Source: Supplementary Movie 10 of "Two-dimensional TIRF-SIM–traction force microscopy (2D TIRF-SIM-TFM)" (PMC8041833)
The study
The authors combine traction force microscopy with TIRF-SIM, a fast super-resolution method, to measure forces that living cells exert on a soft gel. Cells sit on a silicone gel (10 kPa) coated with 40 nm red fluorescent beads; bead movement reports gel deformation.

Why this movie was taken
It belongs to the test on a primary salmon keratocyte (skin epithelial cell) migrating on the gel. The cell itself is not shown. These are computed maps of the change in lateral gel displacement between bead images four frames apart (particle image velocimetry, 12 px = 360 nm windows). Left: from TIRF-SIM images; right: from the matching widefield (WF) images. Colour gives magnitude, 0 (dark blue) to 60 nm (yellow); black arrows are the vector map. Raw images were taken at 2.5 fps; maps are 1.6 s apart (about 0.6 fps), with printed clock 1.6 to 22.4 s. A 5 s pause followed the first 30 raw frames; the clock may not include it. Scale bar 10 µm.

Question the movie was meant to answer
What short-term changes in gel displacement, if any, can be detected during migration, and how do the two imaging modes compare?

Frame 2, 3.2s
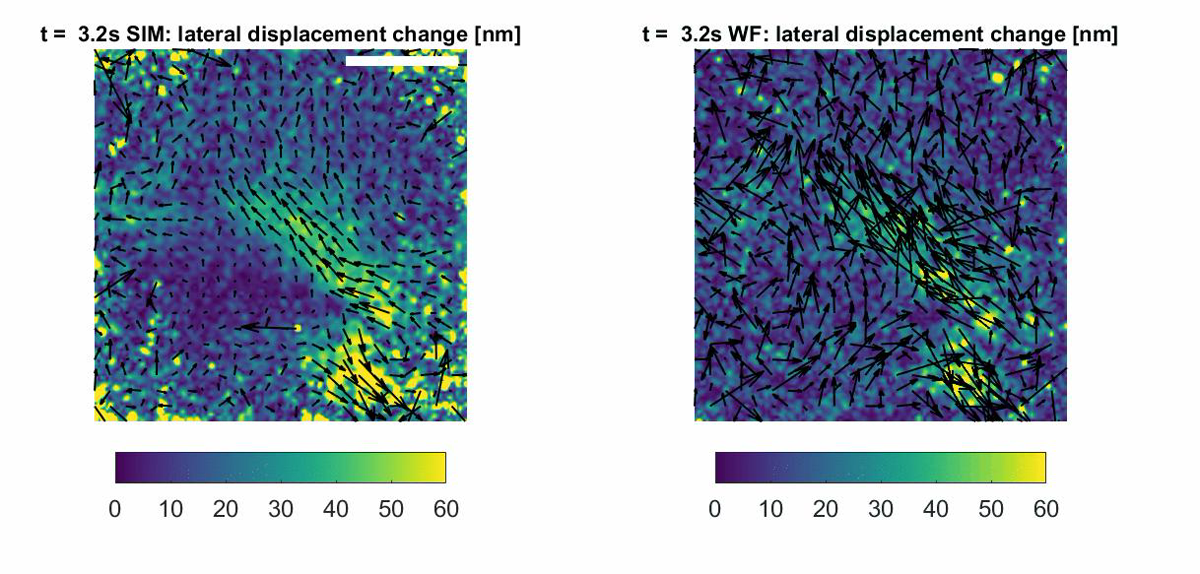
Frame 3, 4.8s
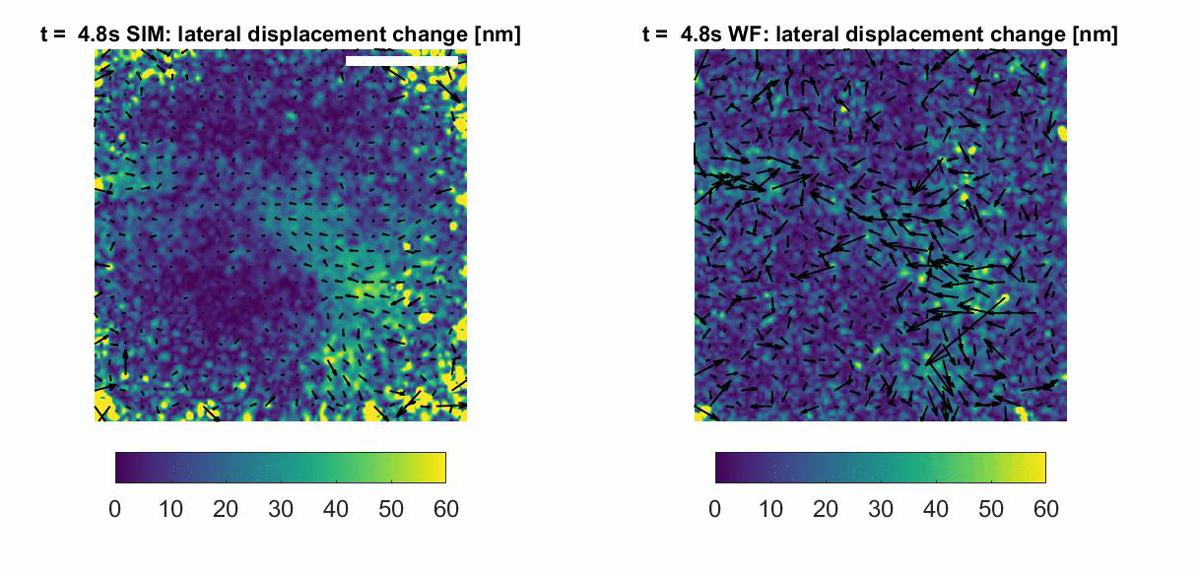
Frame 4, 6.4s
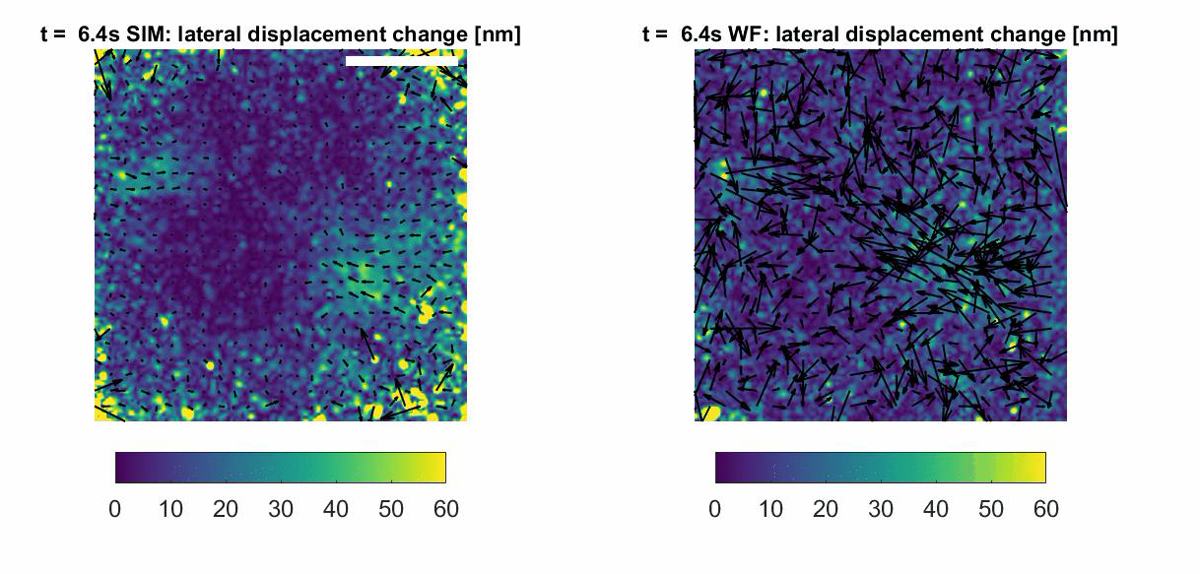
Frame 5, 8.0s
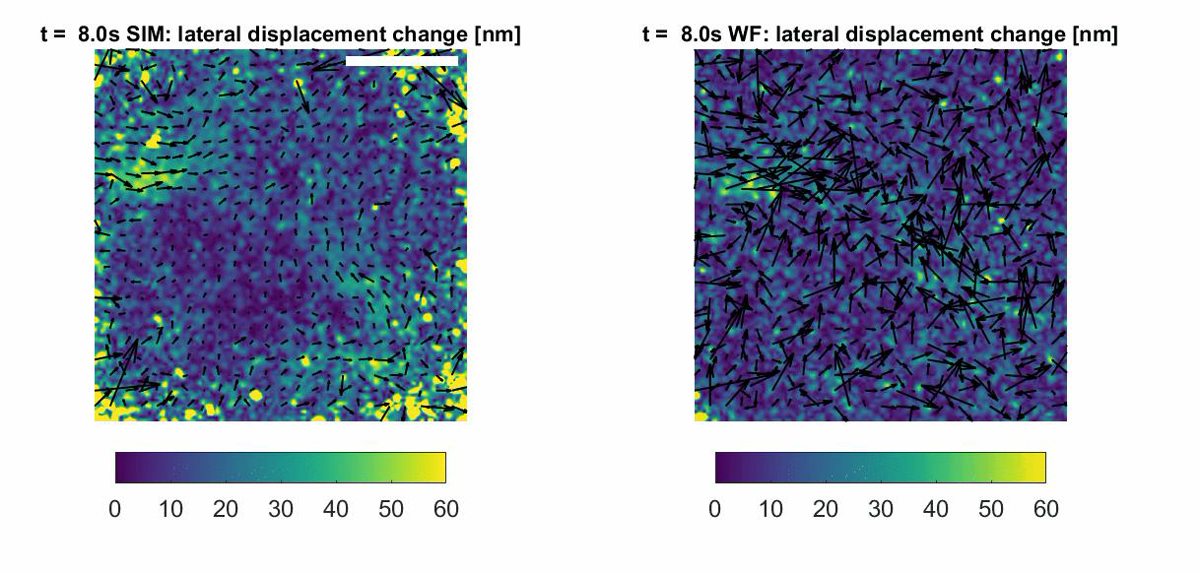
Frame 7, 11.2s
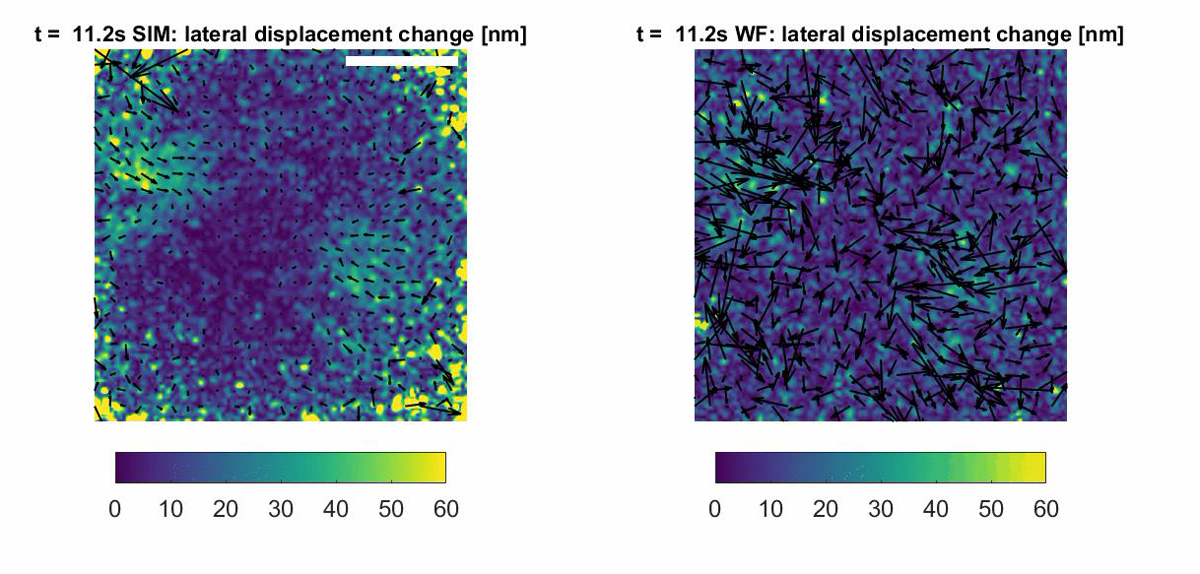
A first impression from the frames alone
The right-flank release zone stays put, then moves forward much faster than the cell. Frames: the outward zone lies at nearly the same level at 3.2, 4.8 and 12.8 s, although it is weak or unclear between. It then sits progressively higher at 16.0, 19.2 and 20.8-22.4 s, a shift of about 6-7 µm in 9.6 s of clock time. The notes give cell advance of only about 1 µm in that period, from the companion recording. A fixed traction pattern carried by the cell cannot explain this. Inference: release may pass from one adhesion group to the next along the flank, like a peeling or unzipping front, after a waiting period. Separate release events at different fixed sites could look the same in maps 1.6 s apart. In keratocytes generally, the strongest traction is at the lateral rear, so adhesions in a row there are plausible.

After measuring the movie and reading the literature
Grip release first follows, then outruns the cell
In one crawling fish skin cell, the place under its right side where the gel springs back at first moves along with the cell and then, within about ten seconds, shifts forward faster than the cell in a few bursts.

A crawling fish keratocyte pulls hardest at its two side wings. The finding says that under the right wing the place where the gel springs back waits, then runs forward much faster than the cell, perhaps as adhesions peel off one after another.

Limits first: this is one cell, one flank and about three bursts. Adhesions were not labelled, so the peeling idea cannot be tested here.

I tracked the beads in the companion 2.5 fps recording of the same cell. The result reproduces the right-flank pattern and agrees between both reconstructions. The outward zone is real.

What it does is best seen relative to the cell. Before the imaging pause it moves at the same pace as the cell: 0 of 8 estimates show any excess over the wing edge or the centroid. After the pause it exceeds the wing's own rear edge by 0.16-0.24 µm/s and the centroid by 0.25-0.27 µm/s, in 8 of 8 estimates. So the two-phase description survives, but the first phase is riding along, not clear standing still: between 3.2 and 12.8 s the peak advances 2.3 µm, the centroid 0.7 µm, and the border slips back 0.4 µm. The later shift is 4.3 µm by centroid and 6.1 µm by border, over about 12 s because the clock omits the pause. The acceleration is confined to the inner flank (6 of 6 estimates there, 0 of 6 in the outer band). The left flank does not outrun the centroid (0 of 8).

Why? In the absolute maps the whole right grip patch slides forward. One sliding patch explains 91-94% of the change in 3 of 3 intervals, at about twice cell speed; carried at cell speed it explains 46-72%. The right patch moves 2.2 times as far as the left and the cell turns about 6°, too little to explain it alone. Bead columns let go in rear-to-front order. Ordinary turnover, old rear adhesions failing while newer ones ahead take load, is my preferred reading.

Against it: stress maps fit the sliding patch only moderately (0.48-0.58), the patch does not show the change of pace that the release zone shows, and neighbouring columns start releasing almost together, so no travelling front is resolved. The change of pace also coincides with the only break in illumination, so an effect of light or rest is open.

The paper pictures the forward shift (Fig. 3e-g, Supplementary Fig. 3) without measuring it. Published work describes persistent rear traction poles and front-to-rear adhesion turnover; key older keratocyte papers could not be opened. I rate this a new case of a known kind, in one cell.

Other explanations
1. Fixed pattern carried by the cell. Before the pause the release position is compatible with it (0 of 8 estimates show excess). After the pause it fails (8 of 8 exceed wing and centroid), and in absolute maps it explains only 46-72%. As full account about 10%.

2. Unzipping, one adhesion group triggering the next: about 15%. For: rear-to-front order, bursts, change of pace. Against: within 2 of 2 late bursts the neighbouring columns y 345 and 320 begin to fall within about a frame of each other, so no propagation is resolved. My 0.9 µm Gaussian window and gel elasticity blur single sites. Needs labelled adhesions; cannot be run.

3. Separate sites that happen to lie in order: about 10%. Three bursts cannot exclude it.

4. Pause or illumination effect: the change of pace coincides with the single break in imaging. Light-triggered or rest-triggered release cannot be separated from spontaneous timing (not estimated; left open within the main reading).

5. Drift, focus, bleaching or PIV artefact: under 3% for the forward shift itself. The visible jump at 12.8 s is inflated by the omitted pause.

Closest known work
NEAREST OPENED: PMC8666840 (passages read), Dictyostelium fan cells. It says keratocyte traction foci at the posterior are persistent and nearly symmetric, and that adhesions form in front, mature and are released. Same: adhesion turnover behind. Left as new here: in one cell, a seconds-scale change from riding with the cell to outrunning it on one flank only.

PMC6396918 (passages read): keratocyte pairs; strongest forces at lateral rear edges; left-right traction symmetry broken during collision avoidance. Differs: minutes, pairs, no release tracking.

PMC3086868 (passages read): keratocyte shape vs adhesion strength; asymmetric cells at high adhesion; no traction release in the passages.

PMC8041833 (source, opened): forward patch shift pictured, not measured.

Leads from memory only, not found by search: Burton 1999, Oliver 1999, Barnhart 2010 'Bipedal locomotion' (cited in PMC3086868). The last may already cover alternating rear-wing release. PMC6050267 and PMC5039689 were not opened.

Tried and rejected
- My first draft said the zone outran the cell throughout. Withdrawn: no excess before the pause (0 of 8).
- It also said the zone ended 1.5 µm inside the wing edge. Withdrawn: the end offset runs from -0.9 to +1.2 µm depending on mask threshold; only the starting offset, 1.3-2.1 µm behind the edge, is stable.
- It miscounted pre-pause estimates: 13 of 18 intervals exclude zero motion, 7 of 18 exclude 0.05 µm/s.
- '6-7 µm in 9.6 s': upper end, and about 12 s.
- Movie 8's scale bar (90 of 378 px) disagrees with Movie 7's (137 of 480); the scale fit was ambiguous, so three scales were tested and ratios used.
- Mask thresholds of 0.25 and 0.4 lose the dim wing and were not used for it.
- Movie 8's last displacement frame is blank. Traction inversion assumed a thick gel; only positions are used.
- A check returned no output; its saved SIM field passed the comparison with Movie 10.

